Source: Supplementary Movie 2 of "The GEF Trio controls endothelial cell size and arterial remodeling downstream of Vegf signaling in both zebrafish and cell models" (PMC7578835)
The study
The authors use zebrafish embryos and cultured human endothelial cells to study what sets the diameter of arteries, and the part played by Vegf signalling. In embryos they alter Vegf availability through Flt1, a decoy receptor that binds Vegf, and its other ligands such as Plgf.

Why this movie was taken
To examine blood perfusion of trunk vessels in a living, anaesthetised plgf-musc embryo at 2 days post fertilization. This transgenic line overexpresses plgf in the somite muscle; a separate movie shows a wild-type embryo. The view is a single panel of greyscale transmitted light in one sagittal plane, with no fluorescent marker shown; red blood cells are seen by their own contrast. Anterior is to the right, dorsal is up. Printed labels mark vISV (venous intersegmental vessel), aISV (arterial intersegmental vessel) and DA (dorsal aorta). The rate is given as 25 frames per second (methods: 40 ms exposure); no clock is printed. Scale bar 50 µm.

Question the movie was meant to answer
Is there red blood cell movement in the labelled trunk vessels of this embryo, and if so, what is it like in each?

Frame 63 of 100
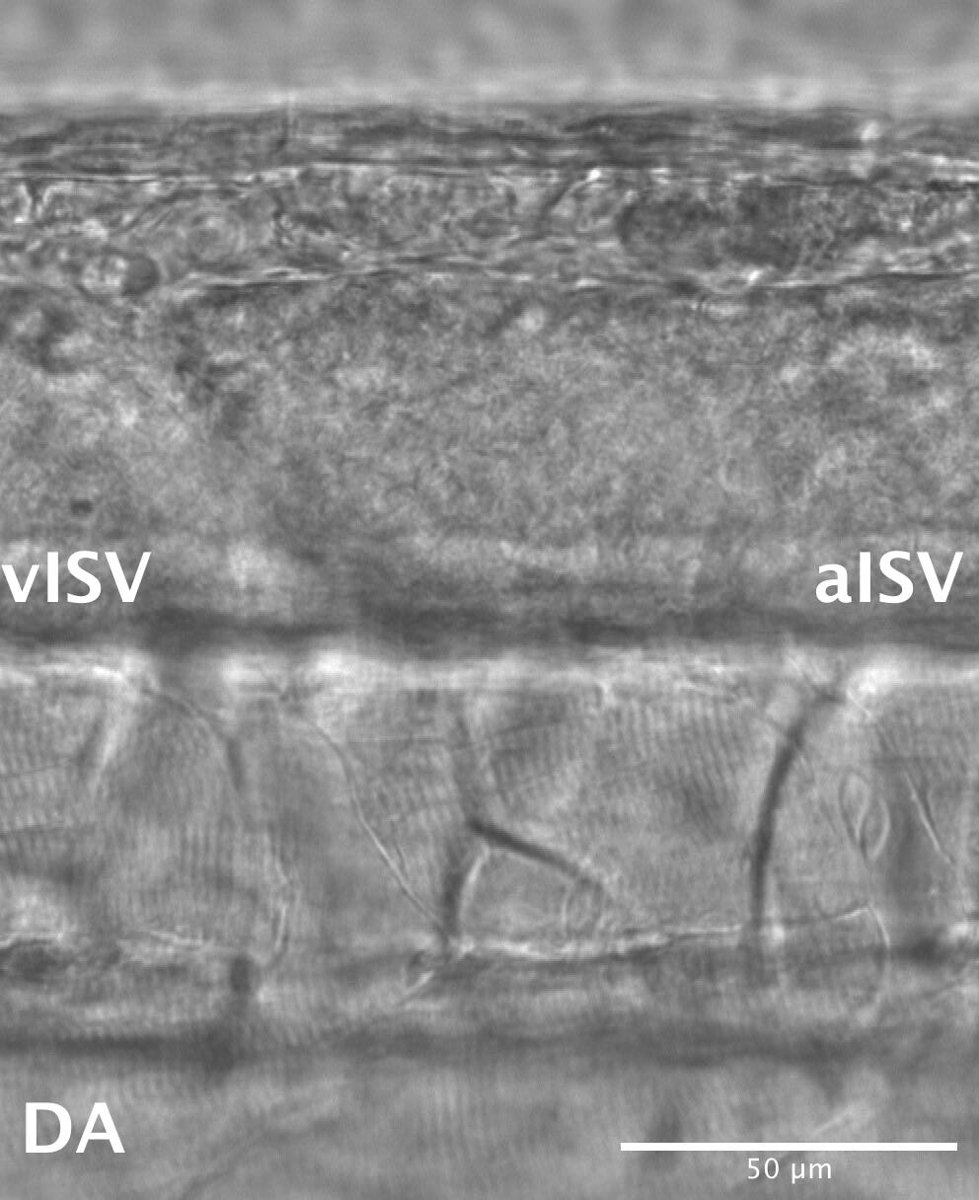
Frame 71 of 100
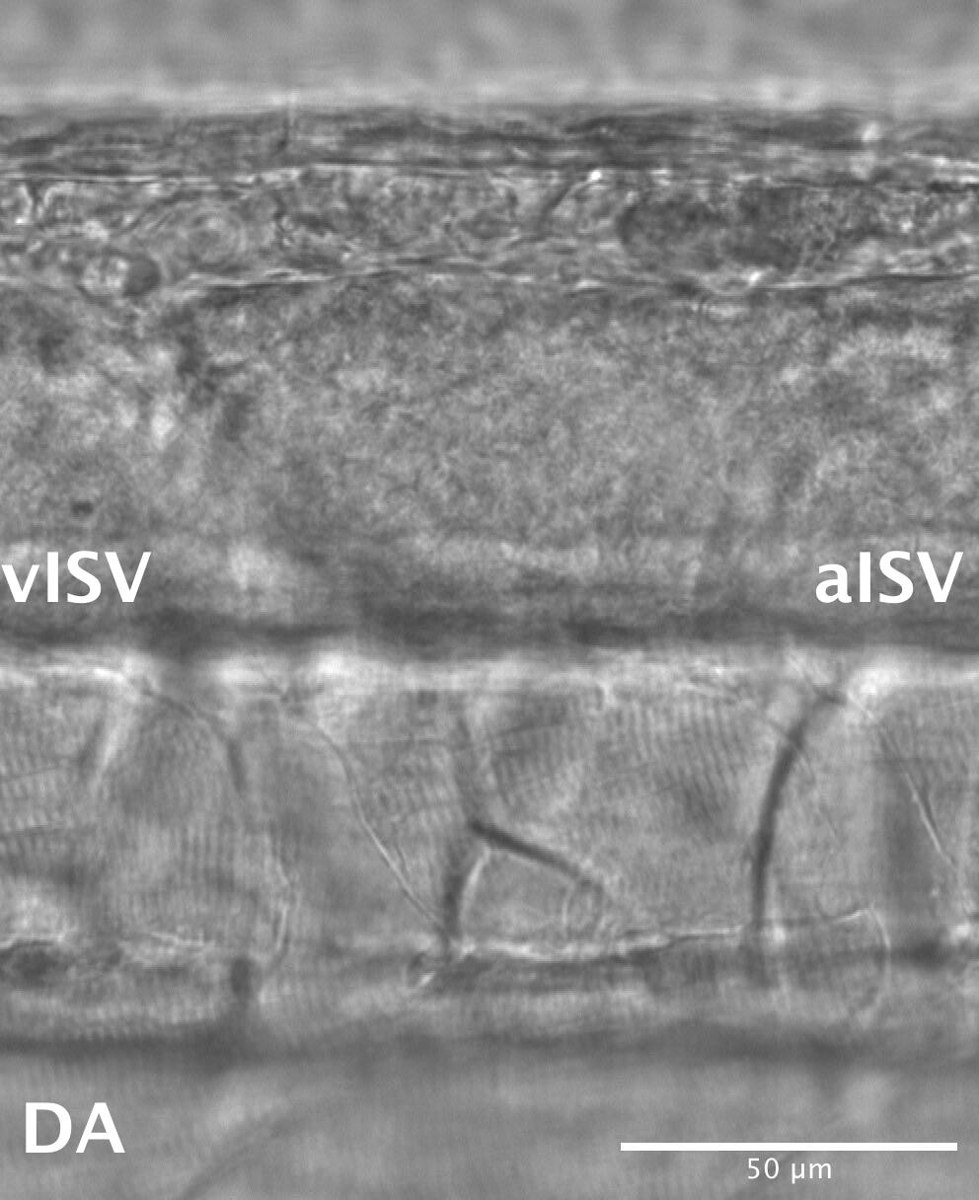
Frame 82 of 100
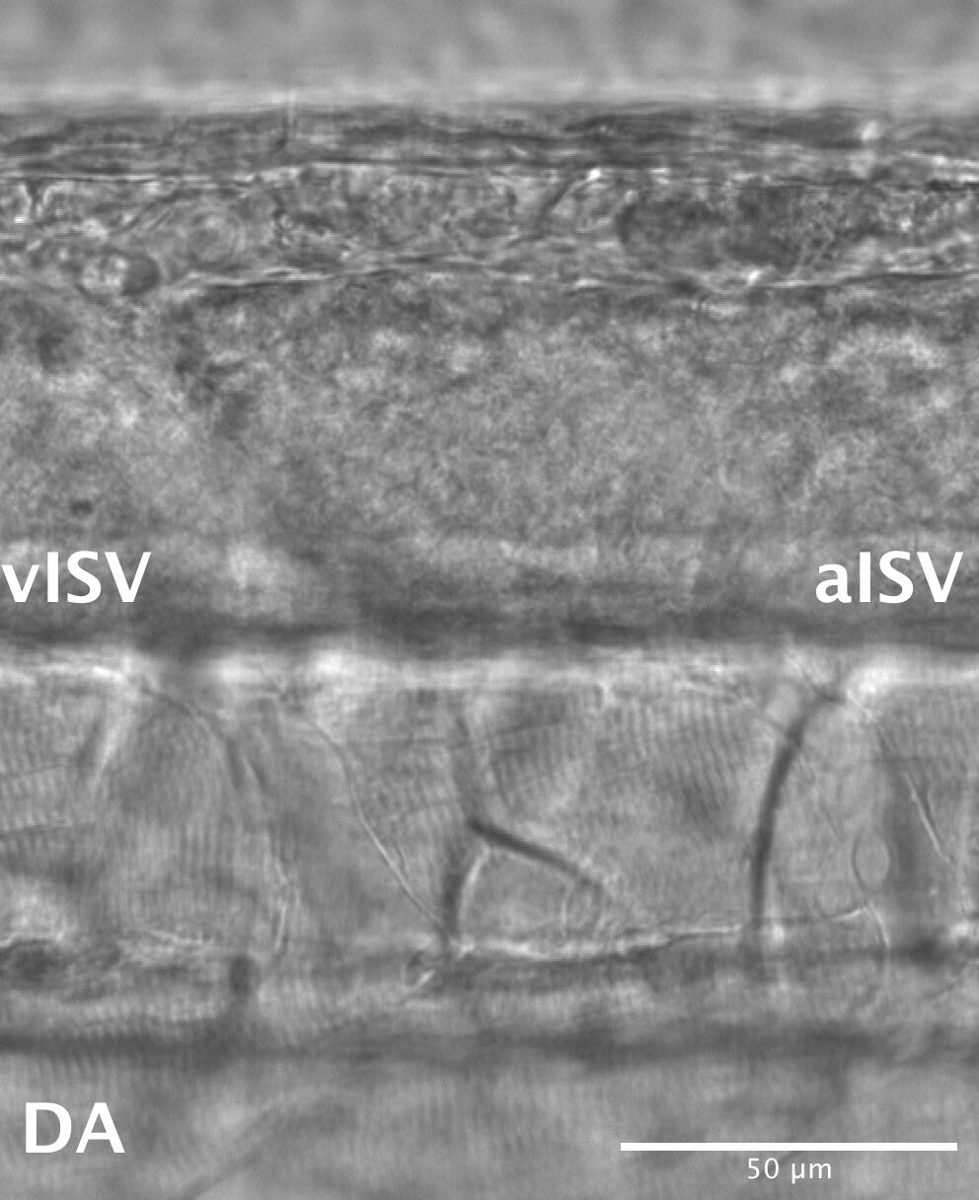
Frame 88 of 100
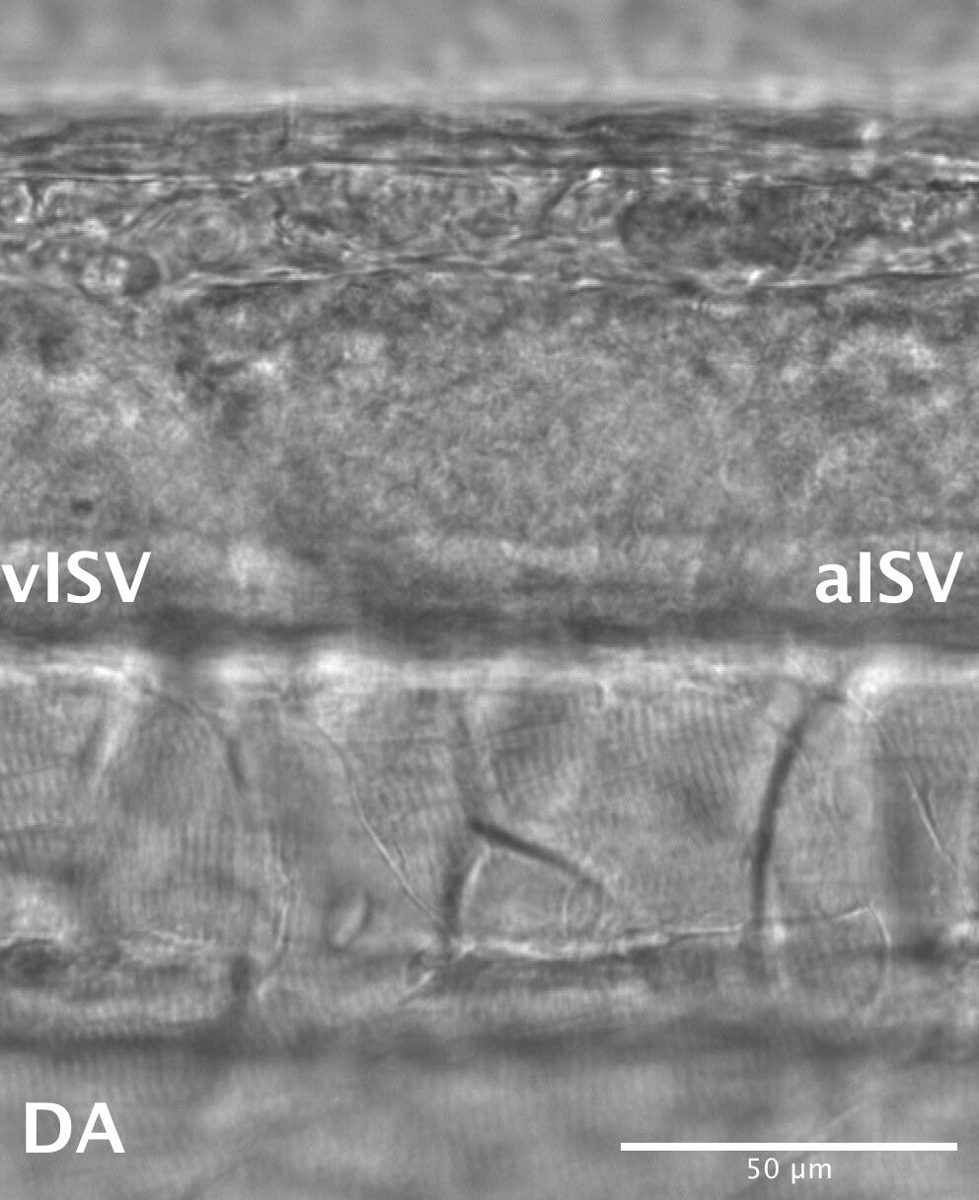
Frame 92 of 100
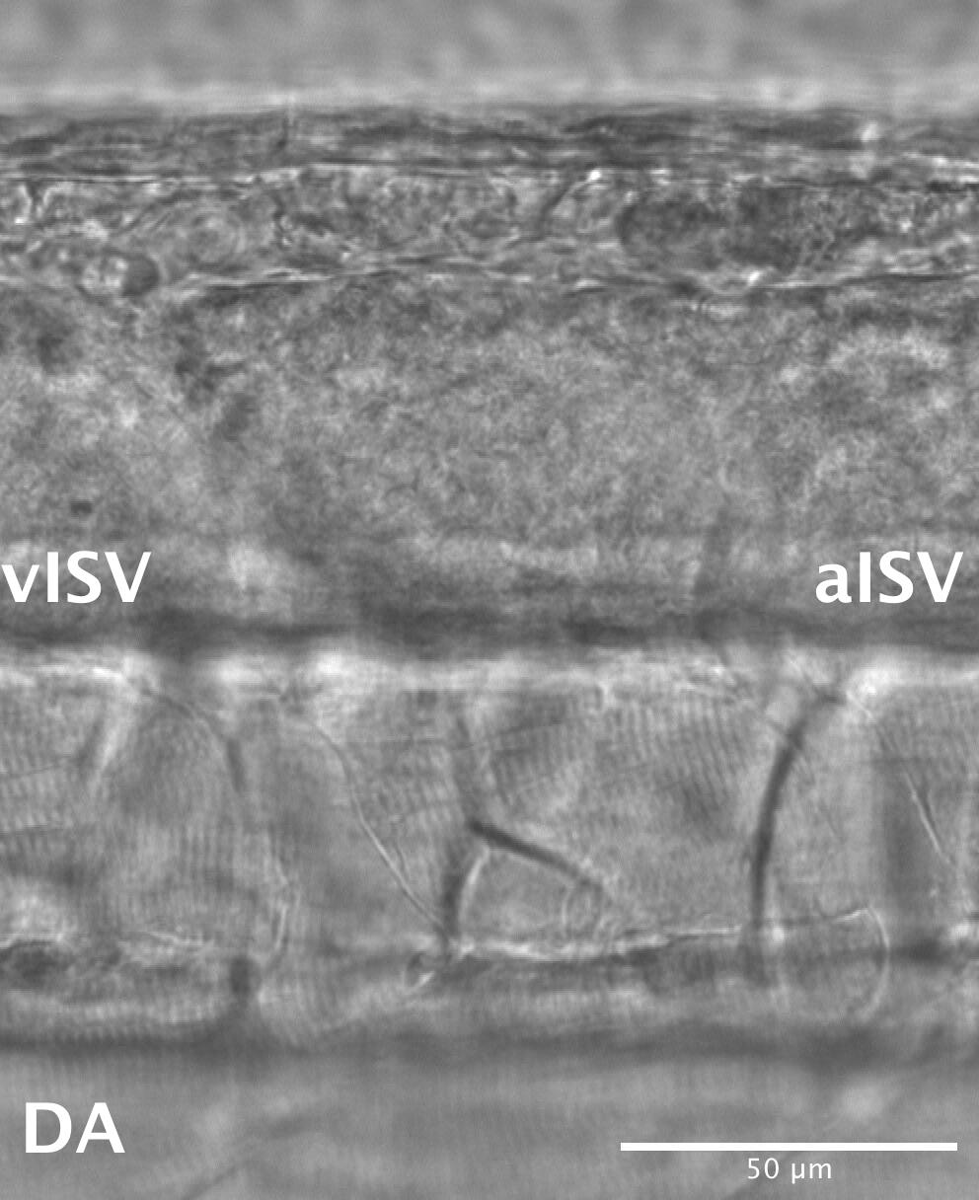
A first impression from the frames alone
The ventral aISV holds red cells side by side and is slower than its dorsal half. During one aortic pause, two overlapping lens-shaped red cells climb together just above the aortic roof (clearest in frames 57-63). In the next pause a column climbs there at about 30 µm/s while a cell in the dorsal half moves at nearly 60 µm/s. With no branch between the stretches, continuity of flow would make the slower stretch wider. In a line meant to free Vegf, this could mean that arterial widening is graded, strongest near the aorta. The overlap could also be two cells stacked in depth, and cells nearer the wall travel slower, so width is inferred.

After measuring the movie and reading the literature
Slower blood cells low in a widened artery
In the one pause between heartbeats where both levels could be tracked, red cells near the base of one small artery moved at about two-thirds the speed of a cell higher up, which does not show that the artery is widest near the aorta.

The tests that would decide this could not be run: the movie has no wall marker, only one pause has trackable cells at both levels, and wild-type Movie 1 has no matched frames. The one movie where matching was possible, Movie 8, did not reproduce the effect: median ratios were 0.71 to 1.30 depending on the window.

The cells themselves are real. As flow slows after frame 55, two lens-shaped red cells climb together from the aortic roof, overlapping and staggered, in sharp focus to about frame 64. This is one pair in one pause. In a later pause a file of cells follows the same route while a defocused cell climbs beside the neural tube.

In that pause, 1 of 1 matched, frames 80-87 gave 30-47 µm/s ventrally and 46-78 µm/s dorsally, a ratio near 0.66 with three window choices. Template tracking gave 33 and 50 µm/s. The variance map shows one path and no perfused branch, and ventral groups seem to reappear dorsally a beat later.

Several measurements go against a lumen graded from the aorta. Frames 1-2 gave ratios near 1, though fast flow is hard to match; ventral minimum speed ranged from 26 to 41 µm/s between pauses. The next two cells above the lowest one were slower still, 29 and 27 µm/s, probably because the vessel tilts there. The pair spans 7.0 µm, which would fit in a wild-type aISV of about 10.5 µm. Continuity would need only a 1.22-fold width difference; cell position, recoil and local irregularity remain untested alternatives. Tilt is a poor explanation for the sharp lowest cell, and the equal speeds across the pair argue against a strong lane effect there.

Movie 3 shows cells abreast at a broad aISV base but no dorsal level. The source already reports multiple erythrocytes in enlarged aISVs and averaged seven widths per vessel. The plgf-musc panels I viewed show irregular calibre without a steady ventral maximum by eye; Fig. 4 and other supplementary figures were not viewed.

In wild type at 2 dpf, aISVs are reported to narrow ventrally, limiting red-cell entry in a model. Ventral widening in plgf-musc would reverse that. This movie allows it but does not show it; I put it at 10%. Plotting the seven widths by position in plgf-musc and wild type would decide it.

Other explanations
1. Lumen truly widest ventrally: about 12%. For: ratio 0.66 in 1 of 1 matched pauses, no perfused branch, broad aISV base in Movie 3 (about 25 µm by eye). Against: one pause; Movie 8 inconsistent; ratio near 1 in frames 1-2; the pair's 7.0 µm span is less than the wild-type mean of about 10.5 µm (Fig. 1l), so it does not need widening; the next cells up were no faster. Movie 3's base may be only the aortic funnel.
2. Lane effect: possible contributor. In Poiseuille flow a cell halfway to the wall moves at 0.75 of axial speed (established physics). The low cell is left of the strip midline but the lumen axis is unknown. Against: pair sides 25 vs 28 µm/s at frame 61.
3. Foreshortening: unlikely alone for the low cell, sharp over frames 57-64 and 81-84. Likely higher in the notochord stretch, where cells become short transverse arcs and project slower (27-29 µm/s).
4. Elastic recoil in the pause: not tested. An 18 µm/s shortfall for 0.3-0.4 s over 70-80 µm needs about 7-9% area change (inference); near-unity ratio in fast flow is compatible.
5. Dorsal cell in the contralateral vessel: about 5%. Ventral pair at 55-67 is followed by dorsal streaks at 71-77, and the sparse ventral interval 28-46 by a single dorsal streak at 52-56. Suggestive only.
6. Image artefact: excluded for the cells themselves.

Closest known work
Nearest opened: PMC7578835 (source): same line and vessel; abreast cells and mean widening reported; no axial speed or width profile found. PMC10721208 (opened, passages around Fig. 5; figure itself not viewed): wild-type aISVs at 2 dpf narrow from dorsal to ventral, and modelling says this limits red-cell entry and shapes wall shear stress. Same: diameter varies along the aISV and alters flow. Differs: wild type, opposite direction, no Plgf. PMC5747476 (opened, passages): red-cell occlusion in zebrafish segmental arteries, all given one radius of 2.9 µm; variation between vessels, not along one. PMC5234075 (search abstract only, not opened): neuronal sFlt1 and Vegfaa at the neural tube. Left as new: only a ventral/dorsal speed ratio of about 0.66 in one pause of one plgf-musc aISV.

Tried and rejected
Variance-map width (6.5-7.6 µm in the lower ventral stretch versus about 3-4 µm in the neural-tube stretch): agrees with the claim but rejected, because dorsal cells are defocused into bright central spots. Fast-flow speeds: low correlation and stray values (295 µm/s at frame 78), so neither the near-unity ratios nor the low ratio at frame 56 is firm. Wild-type matching: 0 co-visible frames, although the method tracked wild-type dorsal cells in 12-15 frames. vISV as internal control: ventral stretch too defocused. Lateral extent in frames 15-24 (12.4 µm) and 79-86 (9.1 µm): not used as lumen width, since the neighbouring shadow and several cells contribute.

